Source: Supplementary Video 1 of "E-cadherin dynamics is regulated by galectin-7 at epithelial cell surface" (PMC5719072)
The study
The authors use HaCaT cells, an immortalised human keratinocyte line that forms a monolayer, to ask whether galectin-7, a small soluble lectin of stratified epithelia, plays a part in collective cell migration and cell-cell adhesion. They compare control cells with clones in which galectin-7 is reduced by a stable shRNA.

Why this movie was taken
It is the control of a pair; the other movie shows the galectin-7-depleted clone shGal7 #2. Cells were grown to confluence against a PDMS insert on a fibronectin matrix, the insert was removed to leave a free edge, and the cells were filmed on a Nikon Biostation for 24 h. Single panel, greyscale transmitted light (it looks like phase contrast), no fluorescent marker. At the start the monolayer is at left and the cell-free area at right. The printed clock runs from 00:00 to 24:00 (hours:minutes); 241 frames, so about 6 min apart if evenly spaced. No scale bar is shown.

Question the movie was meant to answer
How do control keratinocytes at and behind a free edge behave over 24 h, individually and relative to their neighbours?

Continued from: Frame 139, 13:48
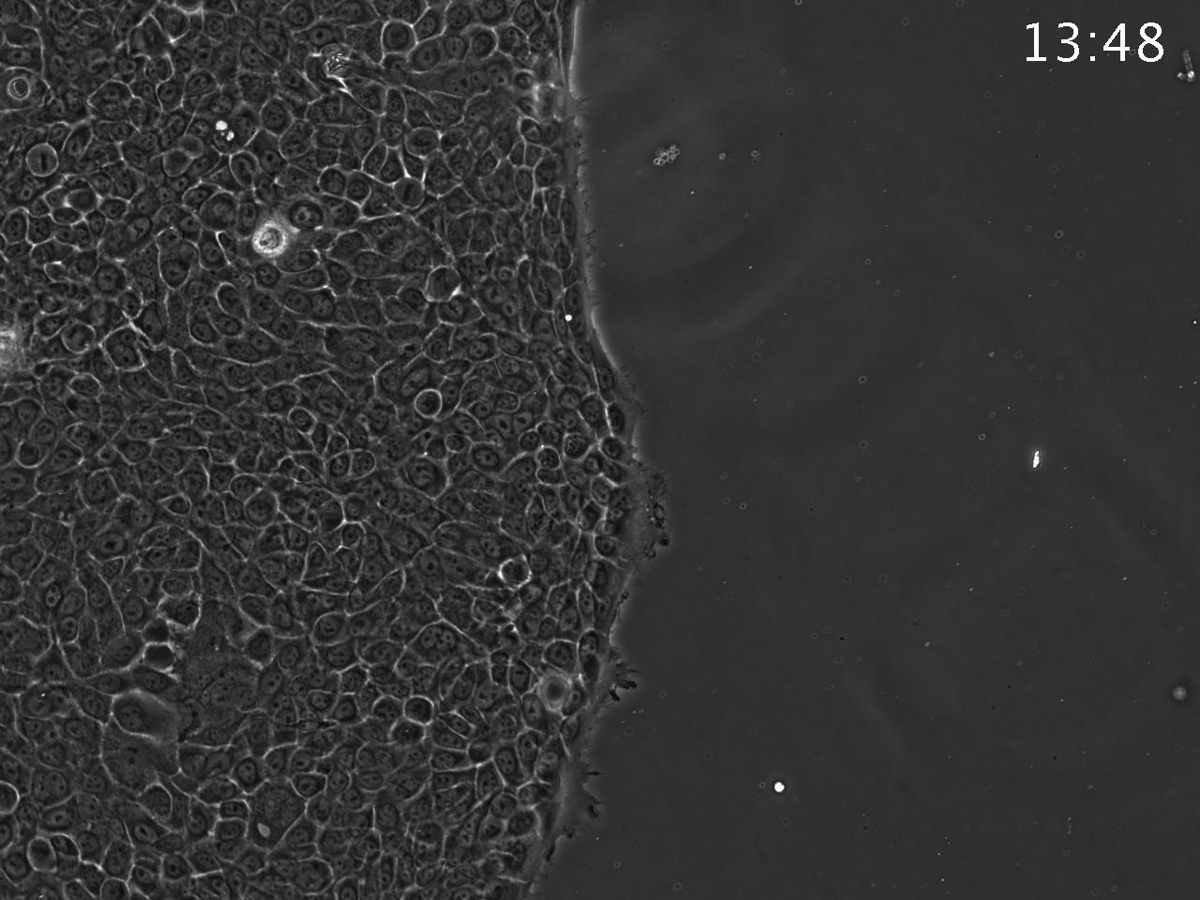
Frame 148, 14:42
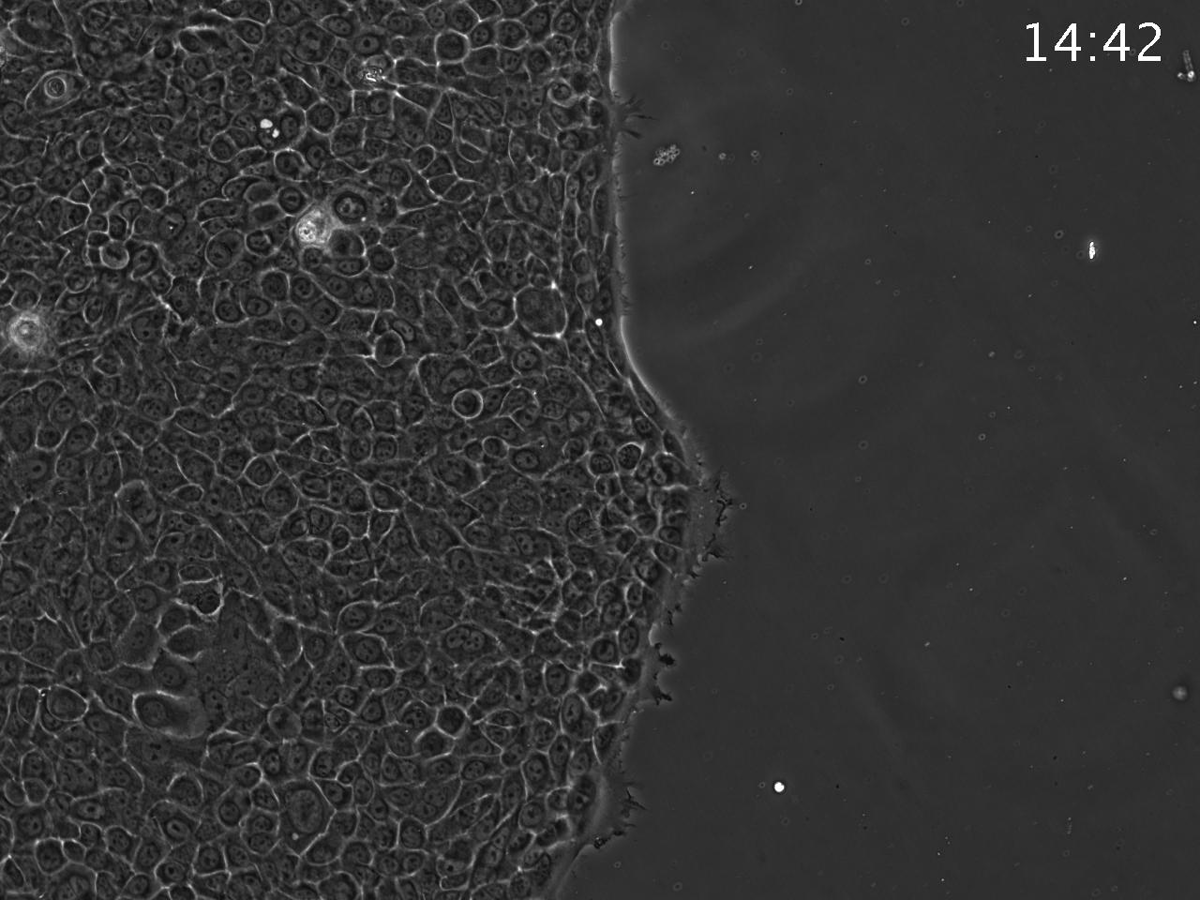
The sheet keeps migrating together, but its border is becoming uneven again. The ruffled lamellae on the shoulder carry it nearly two cell diameters forward, while the upper front and upper cells far behind it gain just over one; deep rows of the lower sheet lag progressively. The border between them moves less and curves inward again. Its cells lie thin and lengthwise along a smooth edge, as expected if a contractile actomyosin cable tensions it, though no cable is visible.

Division accounts for most of the rounding that can be followed. The deep cell with the metaphase-like bar splits cleanly at 14:00. A domed cell several rows back stays round until 14:06, pinches into two lobes from 14:12 and lies as a small pair by 14:42, probably an unequal-looking division. Another rounds near the upper border only around 14:42, with bright points at its corners that suggest tension on held contacts, and is probably entering mitosis. The domed cell near the lower front flattens by 14:24 without a clear pair.

The bright deep bodies now keep pace with the upper front, so their earlier lag was temporary.

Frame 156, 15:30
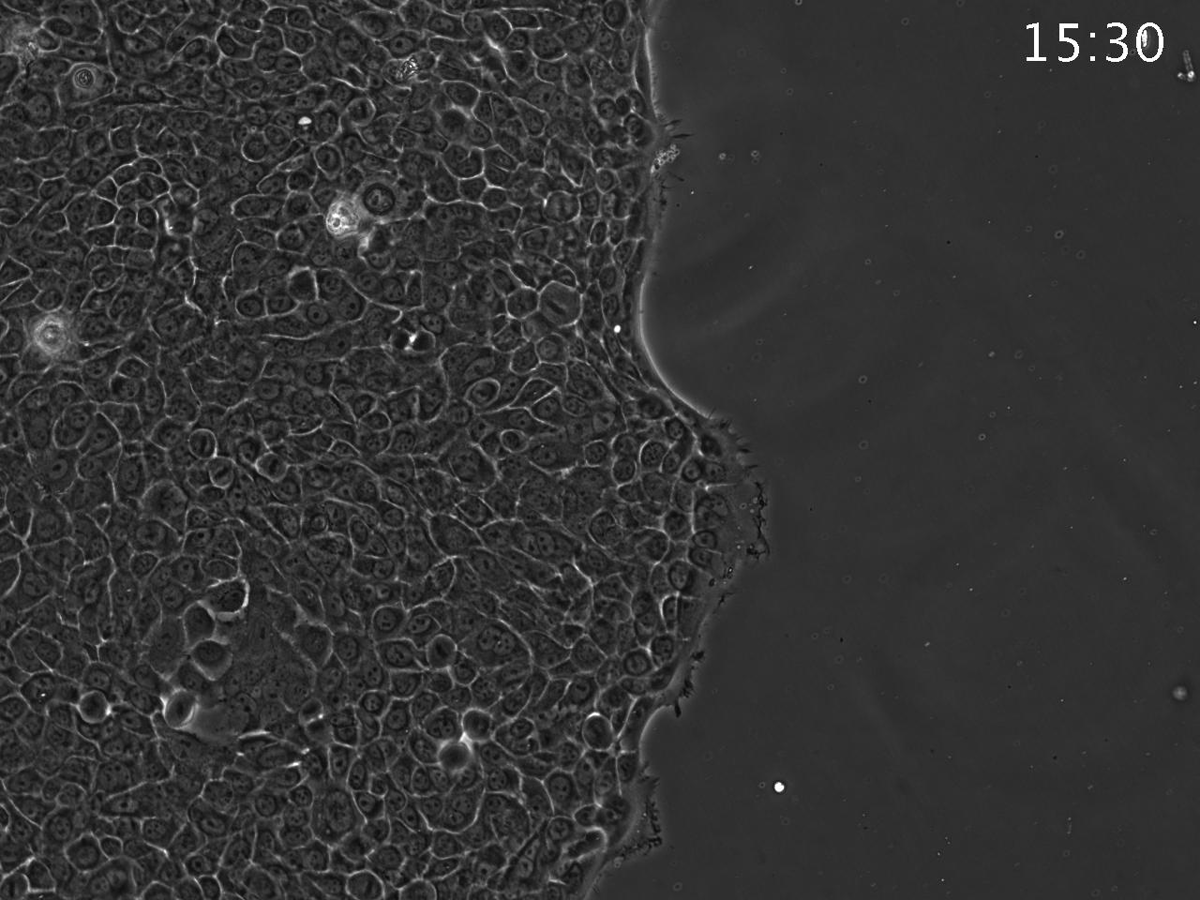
The sheet keeps migrating as one block while its cells divide. The upper front, the shoulder lamellae and the lowest border each gain about one cell diameter, and deep cells travel nearly as far. The concave stretch above the shoulder gains only about half that, so its arc deepens, and a second, smaller arc forms between lamellae on the lower border. This fits cable-like tension between traction sites, though cells there may simply protrude less.

Two mitoses run side by side behind the upper border. Several rows back, a rounded cell shows a plate-like bar by about 15:06, pinches at 15:24 and is two lobes by 15:30. The large domed cell nearer the border gathers its chromosomes into a bar from about 14:54 and still holds that metaphase-like plate at 15:30, turning it within the cell. Contacts stay visibly continuous around both, so division does not interrupt the advance. Another domed cell flattens without a visible division.

Around the large flat cell deep in the lower sheet, several neighbours round or contract, cause unclear.

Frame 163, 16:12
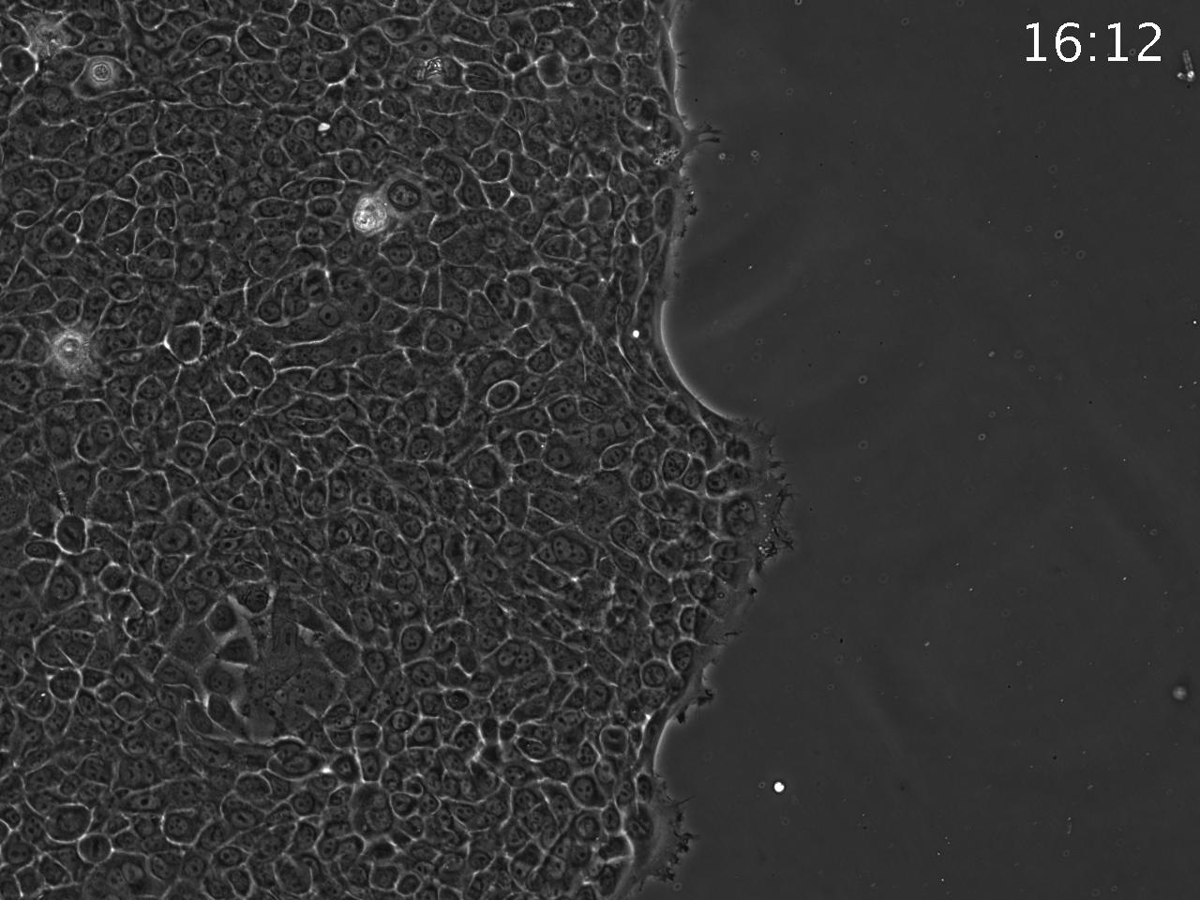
The sheet keeps migrating as one block while its cells go on dividing within it. The upper front and lowest lamellae gain a little under one cell diameter, the shoulder and deep cells about the same or somewhat less. The large concave arc now nearly matches the shoulder and stops deepening, so cells there keep moving, pulled by neighbours or by cable tension. The smaller lower arc lags.

The large metaphase cell near the upper border divides: its plate holds until 15:42, loses its outline at 15:48, and by 15:54 a bright contact separates two daughters, which spread flat by 16:12. Deep in the sheet, single cells round within one frame interval around 15:42, with bright borders and spokes to neighbours, and show bar-like chromosome plates by about 16:06. Their abrupt rounding is therefore mitotic entry, in which cells generally stiffen their cortex and pull in from a flat shape. A cluster of small round cells also flattens between 15:36 and 16:12.

Around the large flat cell, rounded neighbours spread into angular, concave-sided shapes separated by its stretched extensions. That rounding was at least partly reversible, and contacts probably hold under tension.

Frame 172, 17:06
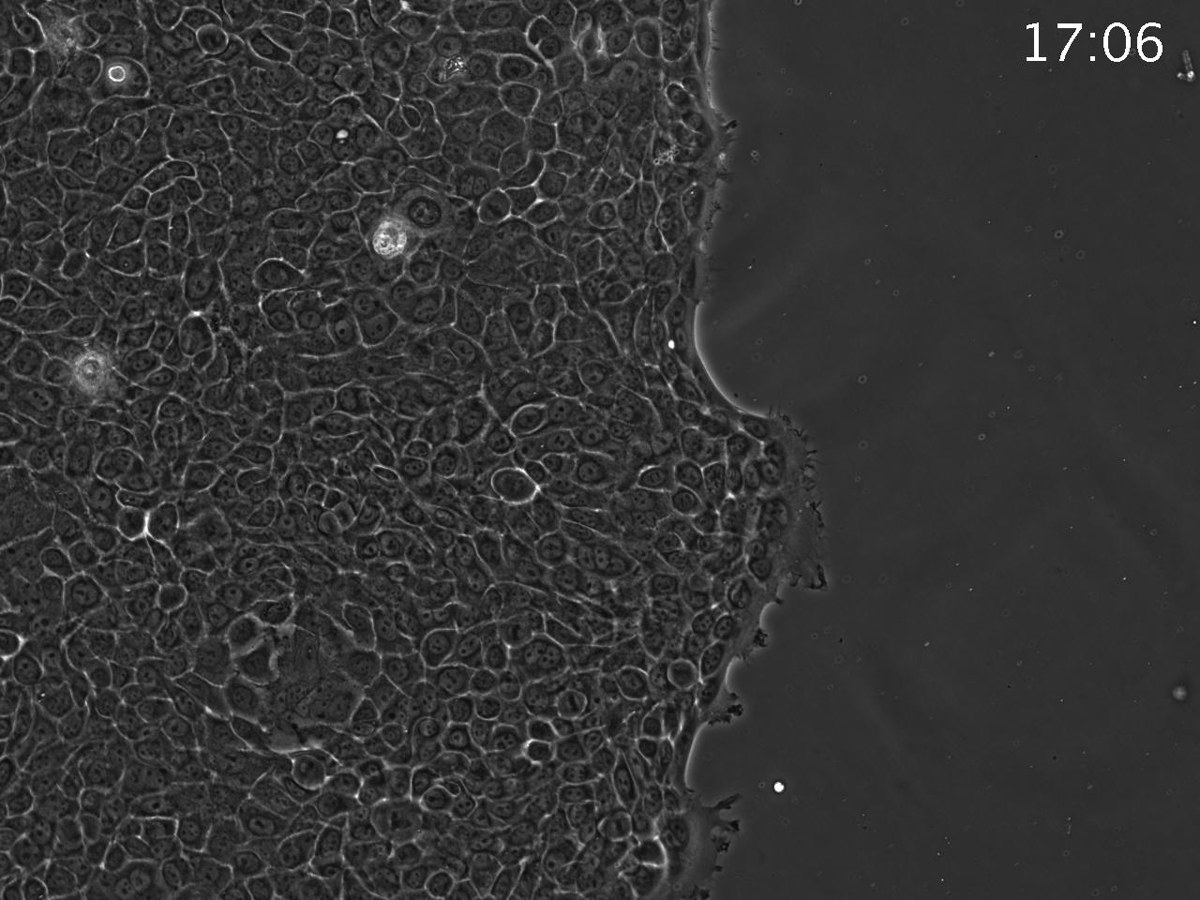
The sheet is stretching as it migrates, because its border is now moving faster than its deep rows. The border gains about one cell diameter along its whole length, while the ring-shaped cell and bright bodies far behind gain only about half that and also slide parallel to the edge. "One block" therefore no longer fits. Border traction probably dominates now, with deep cells thinning, spreading or changing places to accommodate the strain.

The large concave arc keeps pace with the shoulder, and a ruffled fringe opens just above it, so its cells probably gain traction of their own. Below the shoulder, the border becomes scalloped, with small smooth arcs between ruffled points, consistent with tension between adhesive sites.

Division continues deep in the sheet: the two cells that had rounded abruptly around 15:42 each split by 16:30, some 45 minutes after rounding, and another round cell becomes a close pair by about 17:00. Several rows behind the shoulder, a further cell rounds abruptly by 17:06, probably entering mitosis. No gap opens at any of these sites.

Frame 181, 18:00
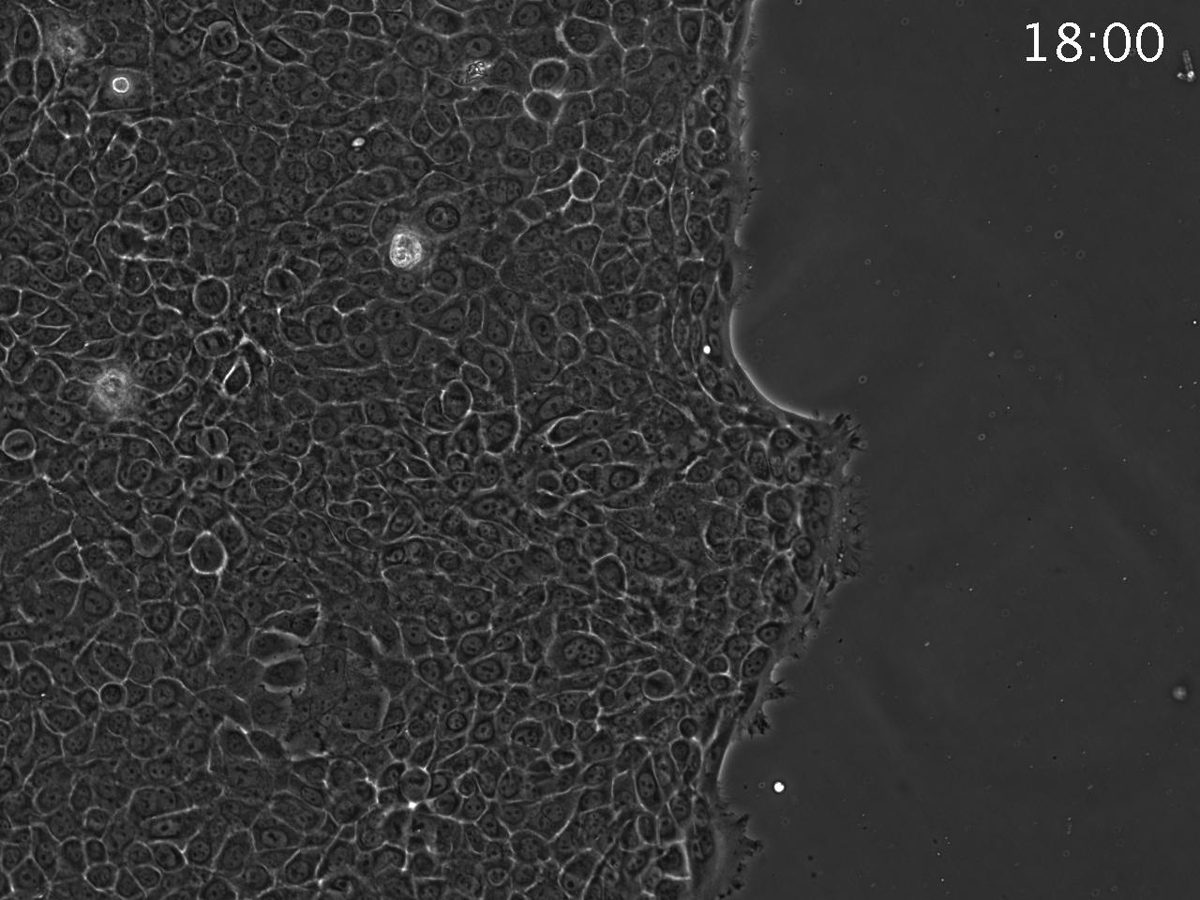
The sheet keeps stretching as it migrates, so the gradient that appeared by 17:06 persists. The border, including the concave arc, gains about one cell diameter, while the ring-shaped cell, its granular neighbour and the bright body deeper down gain roughly half that. A second, smaller bright ring-like cell, even farther back in the upper sheet, hardly advances and slides parallel to the edge. Border cells probably pull hardest while cells behind spread, although weaker crawling in deep rows would give the same gradient.

Below the shoulder, the small scallops merge into a nearly straight slope as lamellae broaden, so those arcs were short-lived. The larger arc above keeps its curvature while moving, which means its cells are neither stalled nor simply overtaken, and cable-like tension remains a guess.

Several rows behind the shoulder, the cell that rounded by 17:06 holds a metaphase-like bar until about 17:42, separates it at 17:48 and is two cells by 17:54. Deeper in the sheet, another holds a sharp bar until 17:54 and shows paired bars by 18:00, and a third still holds its plate. The sheet stays visibly continuous around them.

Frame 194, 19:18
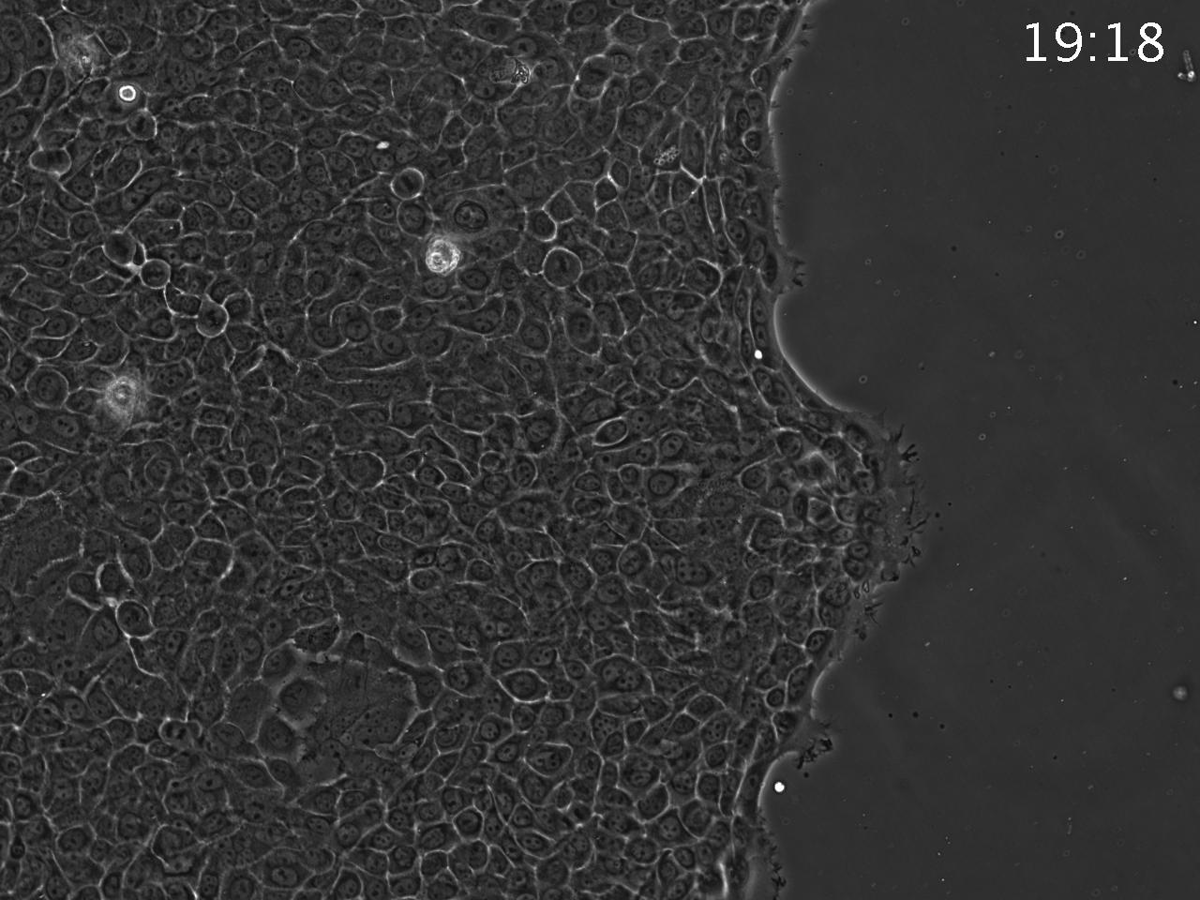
The sheet now stretches in a clear gradient from rear to front. The border gains about one to one and a half cell diameters, nearly two at the shoulder; the ring-shaped cell midway back gains a little under one, and two bright, ring-like bodies far behind barely move. The gradual decline fits border traction being passed rearward through contacts while being lost to friction and cell spreading, though weaker crawling by deep cells remains possible.

The shoulder side of the large concave arc fills in fastest, by roughly one and a half cell diameters, so its sharp corner becomes a slope. Cable shortening could do this, as could neighbours spreading sideways.

Just behind the shoulder two neighbouring cells round from about 18:18. One holds a bar resembling a metaphase plate from 18:42 to the present, so it is in mitosis while close to the fastest-moving lamella; the other stays round, with bright borders converging on it by 19:18, and probably is too. Midway back, another cell rounds progressively from 18:54 and shows a bar by 19:18. Around the large flat cell, bright-edged neighbours flatten again, supporting reversible shape change there. No gap opens at these sites.

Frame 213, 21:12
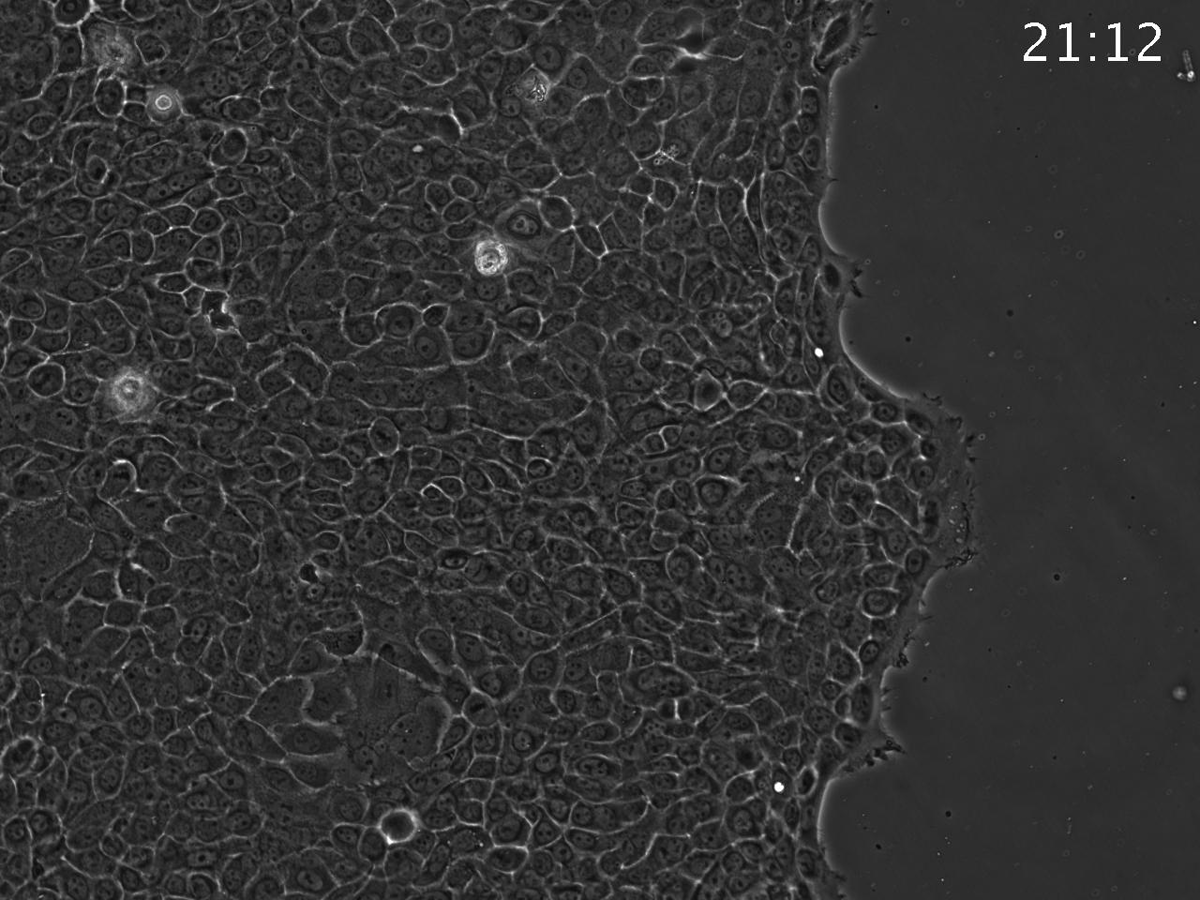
The sheet keeps advancing and stays stretched, although its middle rows recover. The border gains nearly two cell diameters, sweeping past a stationary particle that had lain just ahead of the lower front. The ring-shaped cell midway back nearly matches it, but a smaller ring-like cell far behind gains only about one diameter, and a bright body at similar depth hardly moves. Speed still falls rearward to about half, which fits border traction fading with distance, while the differences between these bodies suggest uneven crawling or coupling.

At the cusp between two smooth arcs on the upper border, a compact dark cell holds a ruffled protrusion, probably an adhesive anchor with tension on both sides. The lower scallops straighten as lamellae advance.

Both rounded cells just behind the shoulder divide by about 19:30, and a cell behind the upper border holds a plate from 20:42, separates it at 21:06 and is pinching in two by 21:12. Deep in the sheet, other cells die or collapse. One becomes very refractile at 20:12 and then an irregular dark remnant; another turns small and dark by 20:36 and then star-shaped, tethered by bright borders. The sheet remains visibly continuous.

